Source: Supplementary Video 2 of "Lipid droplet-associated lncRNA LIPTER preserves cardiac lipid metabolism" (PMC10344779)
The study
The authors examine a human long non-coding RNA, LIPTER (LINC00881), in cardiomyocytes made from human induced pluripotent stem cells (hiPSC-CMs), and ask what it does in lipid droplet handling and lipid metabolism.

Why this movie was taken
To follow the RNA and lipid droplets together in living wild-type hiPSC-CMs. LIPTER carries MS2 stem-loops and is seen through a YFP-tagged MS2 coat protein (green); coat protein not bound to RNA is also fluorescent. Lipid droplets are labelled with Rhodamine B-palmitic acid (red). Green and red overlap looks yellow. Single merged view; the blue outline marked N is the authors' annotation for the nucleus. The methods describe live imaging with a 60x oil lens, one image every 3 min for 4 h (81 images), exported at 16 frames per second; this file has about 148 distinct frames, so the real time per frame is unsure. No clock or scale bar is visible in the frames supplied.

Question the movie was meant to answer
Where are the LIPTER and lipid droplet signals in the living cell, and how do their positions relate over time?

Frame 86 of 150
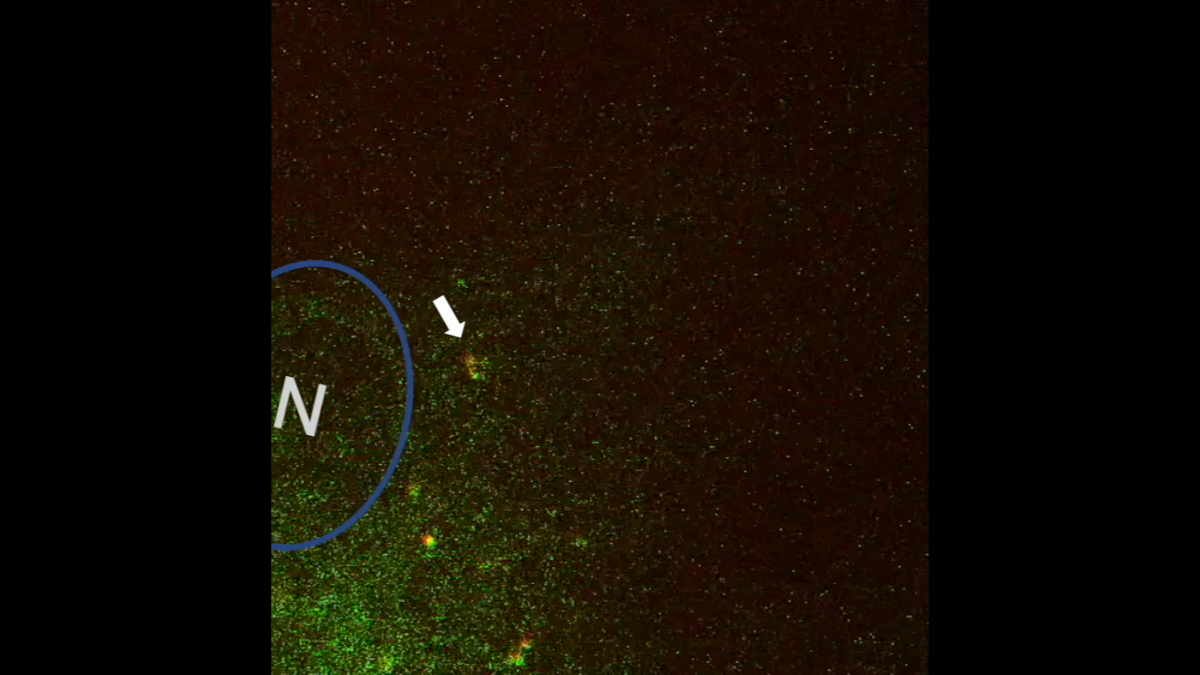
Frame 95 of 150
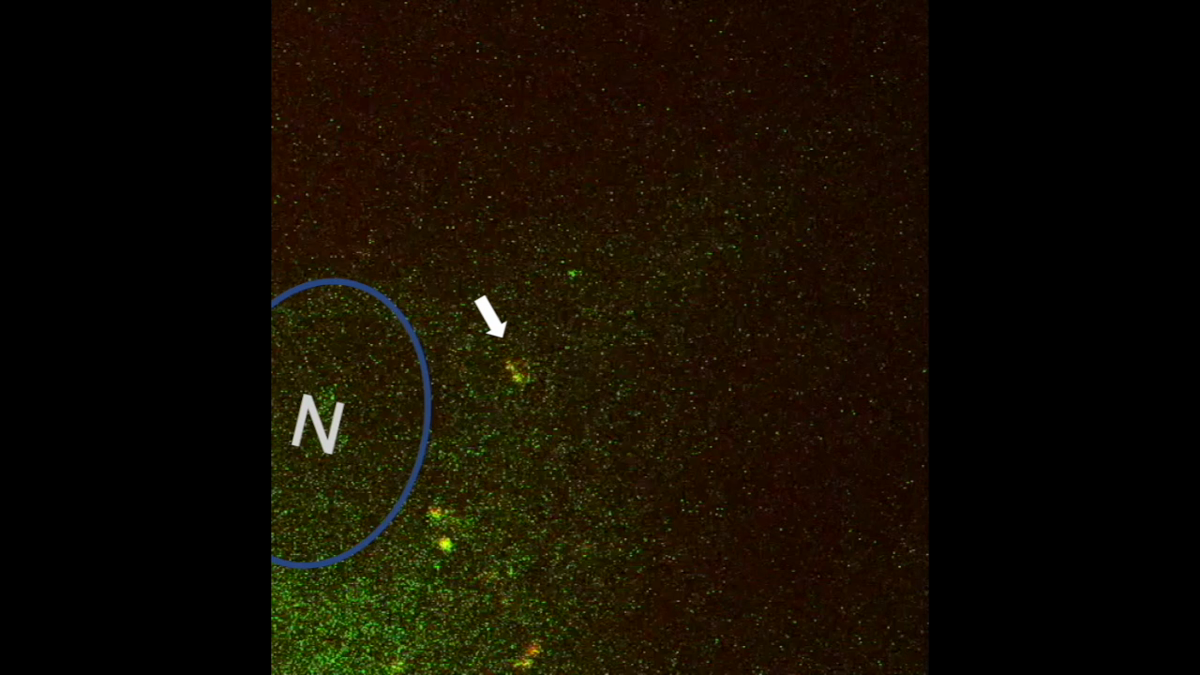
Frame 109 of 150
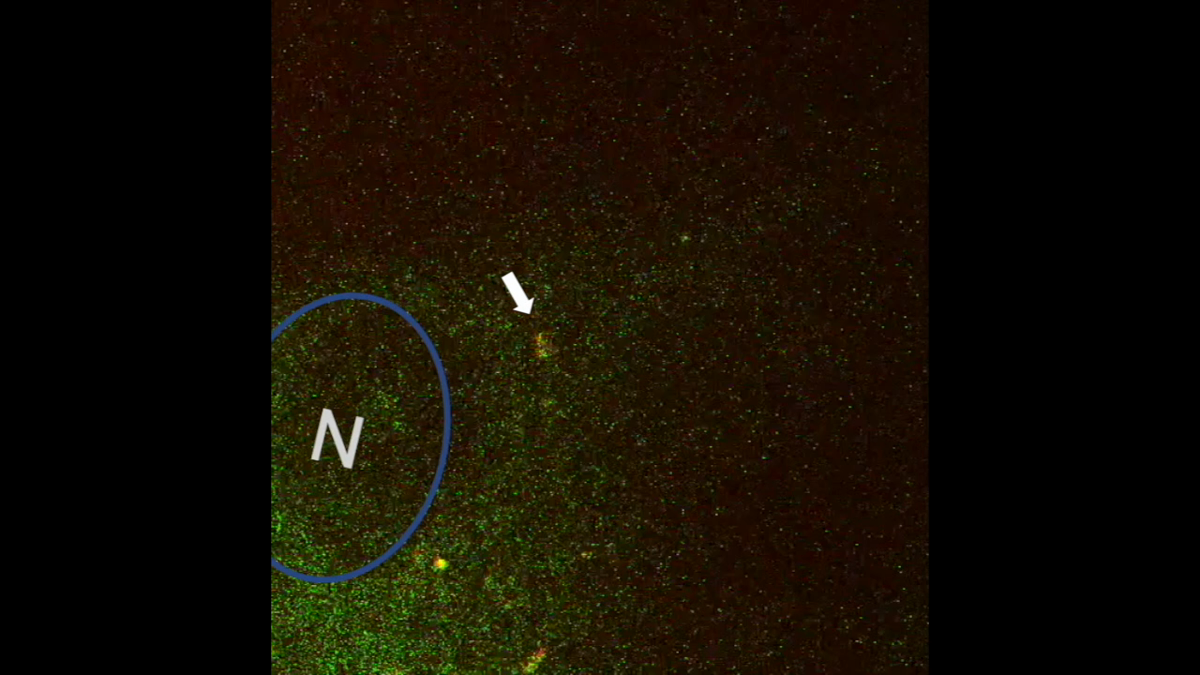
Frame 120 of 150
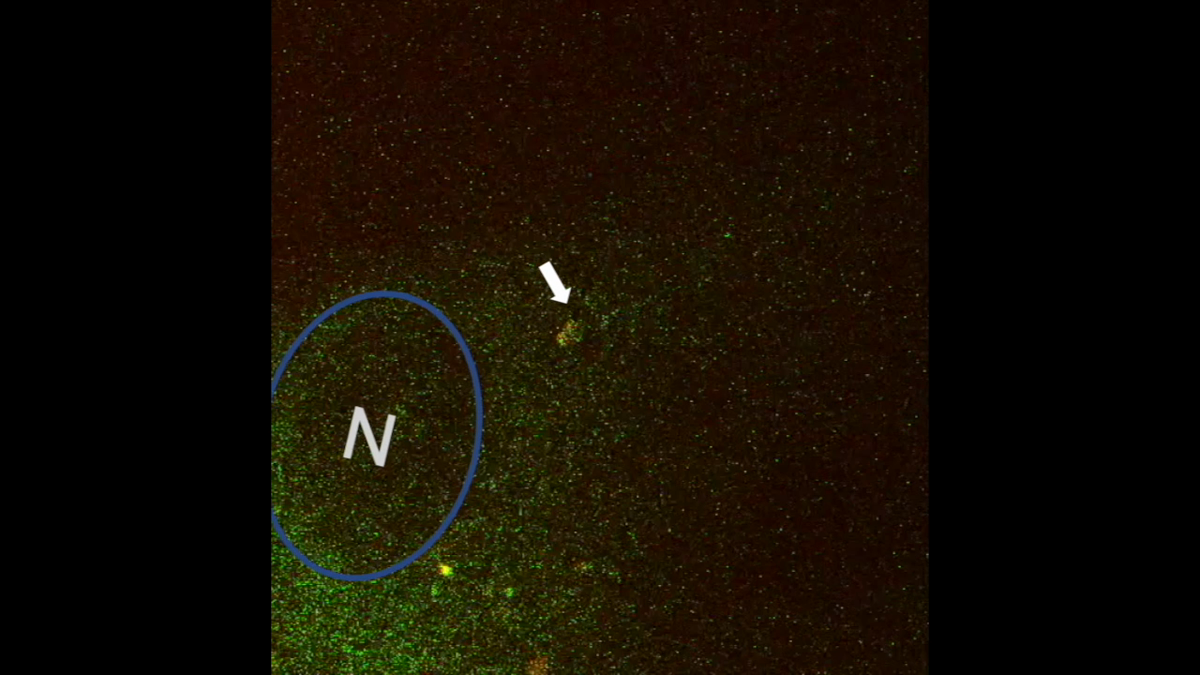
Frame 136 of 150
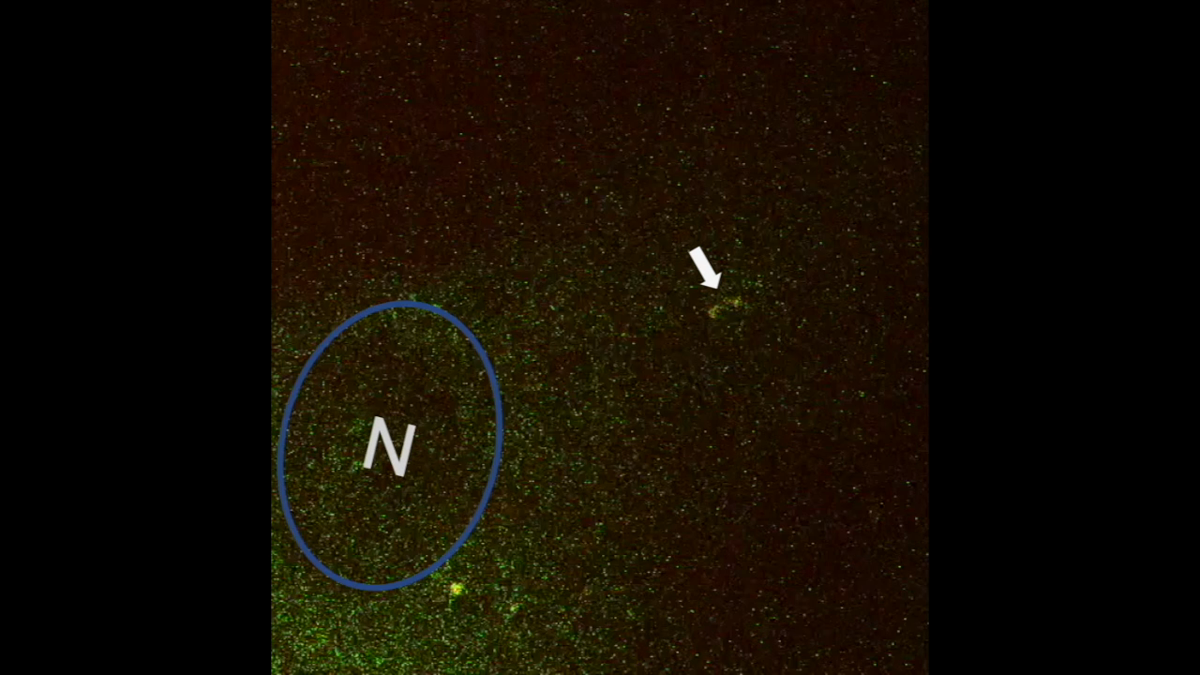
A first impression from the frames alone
A late coat-protein streak repeats the route and step size of the earlier lipid-free particle. Seen: the lipid-free coat-protein particle moves from beside the nucleus outward by about a third of a nuclear width between the exposures at frames 90-94 and 95. At 141-145 a streak without clear lipid stands at nearly the same field position, and by 150 it lies about as far out as the particle did at 95. By eye both steps are close to 0.36 nuclear widths. The nuclear outline moved by roughly 0.4 of its width between the two events, so the route seems fixed to the substrate or cell margin, not to the nucleus. The streak also lies along the direction of travel. Inference: lipid-free LIPTER particles, or coat-protein aggregates, may use a stable track such as a microtubule or actin bundle near the cell edge. Alternatively, the cell edge may make repeated protrusions there. The notes mention both objects but not that they share a route.

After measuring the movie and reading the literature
Two green bodies share an outward path
In one heart-muscle cell, a green particle and later a larger green streak moved outward over nearly the same positions in the image, but with two bodies, no fixed landmark and no label for the cell's fibres, the movie cannot show that they used the same physical track.

The tests that would show a shared track could not be run: there is no substrate or stage reference, no microtubule, actin or membrane label, no live stem-loop-free control, and only two events. What follows concerns two bodies, one pass each, in one cell.

Seen: two green bodies, much greener than the droplets, travel outward over nearly the same image positions. The movie holds 31 real exposures. A compact particle leaves the nuclear side at exposures 16-17 and moves 31, 83, 58, 27 and 31 px per exposure. It clearly exceeds background until exposure 20; at 21 and 23 it passes one test and fails another. The 83 px step noted by the first reader is one interval of this run.

A streak is absent from the route at exposures 26-27, appears at 28 and moves 37 then 44 px. All three of its centroids lie 1.3-3.3 px from the particle's path in image coordinates, but none does in the coordinates of the drawn nucleus (39-66 px off) or of a bright droplet (52-79 px off). Over this stretch the particle path is a straight line between only two measured positions.

The 'equal step' compares 81 px in two intervals with 83 px in one. The streak's mean pace nevertheless lies inside the particle's range, so pace neither supports nor excludes a shared track. The streak's axis, 50 then 28 degrees, only loosely matches travel at 5-6 degrees. Absence of lipid is not proved: corrected red is low, but raw red is high against background at most of these positions, and the droplet control is weak.

Inferred: an outward corridor near the margin is the best reading. One droplet pair also ran outward, 63-69 px deeper. Between the two events a bright droplet shifted about 60 px and the lower cytoplasm about 38 px; if part of this is stage drift, the routes part. Against my reading, the 1.3-3.3 px match is tighter than a loose corridor predicts, and I ran no chance null. A YFP-filled membrane fold remains possible; the margin was too noisy to decide. Cause and LIPTER content are untested.

The source text, Fig. 5, Extended Data Fig. 7, both text supplements and Video 1 report co-migration with droplets but not these bodies or a shared route. Repeated use of one track is known for kinesin-1 in COS cells, and microtubule transport of MS2-tagged mRNA to protrusions in fibroblasts. 'New case of a known kind' is therefore an upper bound: what is left is a two-event coincidence worth checking in the raw files with stage coordinates.

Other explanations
1. One long-lived track fixed to the substrate, used by both (about 25%). FOR: 3 of 3 centroids within 3.3 px in the image frame while the nucleus had moved. AGAINST: 0 of 3 in the nuclear or droplet frames; n = 2; particle path interpolated on this stretch; no cytoskeletal label. If part of the 38 px downward shift is stage drift, the routes part by up to that much.

2. Streak is a membrane fold, ruffle or cell-edge structure filled with YFP (about 15%). FOR: sudden appearance, 14 x 32-53 px at E28-29, changing axis. AGAINST: it moves as a body over two intervals. The haze margin could not decide: best-fit shifts of -40, +6 and +44 px in three bands.

3. Bulk flow or cell movement alone (about 5%). FOR: nucleus moves outward; haze at x = 720 brightens from about 14 to 21. AGAINST: nucleus moves about 8 px per exposure on average, though with larger single steps near 20, against 37-83 px for the bodies between E17 and E18 and E28-E30. The particle's late 22 px steps are not clearly above that.

4. Noise, splice or repeated image: rejected for E16-E20 and the streak; not excluded for the particle at E21 and E23.

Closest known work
Nearest: PMC2749942 (opened by passages). In live COS cells individual Kinesin-1 motors 'moved repeatedly on linear tracks', a subset of microtubules; Kv1.5 vesicles in HL-1 myocytes moved along microtubules. Same: repeated use of one route. Differs: many events, sub-second imaging, tracks identified by staining, no RNA. Left as new: only a possible two-event instance with LIPTER coat-protein label, unproved.
PMC10344779 (source, opened): LIPTER migrating with droplets, MYH10-actin model; no shared route.
PMC8594469 (opened): MS2-tagged mRNA carried by KIF1C on microtubules to protrusions, with peripheral clusters. Differs: mRNA, fibroblasts, fast imaging, nocodazole and motor tests.
PMC7952726 (opened): kinesin-1 distributes mRNA along microtubules in cardiomyocytes; no repeated path in the passages read.
PMC6913125 (opened): free coat protein gives background in MS2 imaging.
PMC5482975 (opened): no matching passage. PMC7359353 (search abstract only): myosin-Va on dynamic actin tracks.

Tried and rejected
Automatic peak list: did not list the particle among the top peaks at E17 or E18, and gave many noise peaks near SNR 10; a check pixel counts (73 and 87 of about 113) show that my blue-based annotation mask clipped the particle there, a likely reason. Replaced by guided tracking with background maxima, which starts from chosen positions and is not blind.
Early track (E1-E12): several guesses failed or were masked (E3, E6, E8 to E12), so the dwell beside the nucleus is not claimed.
Drawn nuclear ellipse: an interpolated annotation, not a measured nucleus.
Bright-pixel test: fixed pixels near the rim say nothing about stage stability.
Lower-cytoplasm correlation: low peaks, 0.24-0.45; fixed pattern may bias to zero.
Haze margin: too noisy.
Kymograph: both visible, but the moving arrow hides part of the route.
My first draft used the streak's 'half pace' as evidence against a shared track; withdrawn, since its mean pace lies inside the particle's range.
Searches: no direct match for RNA particles following one another on one path.

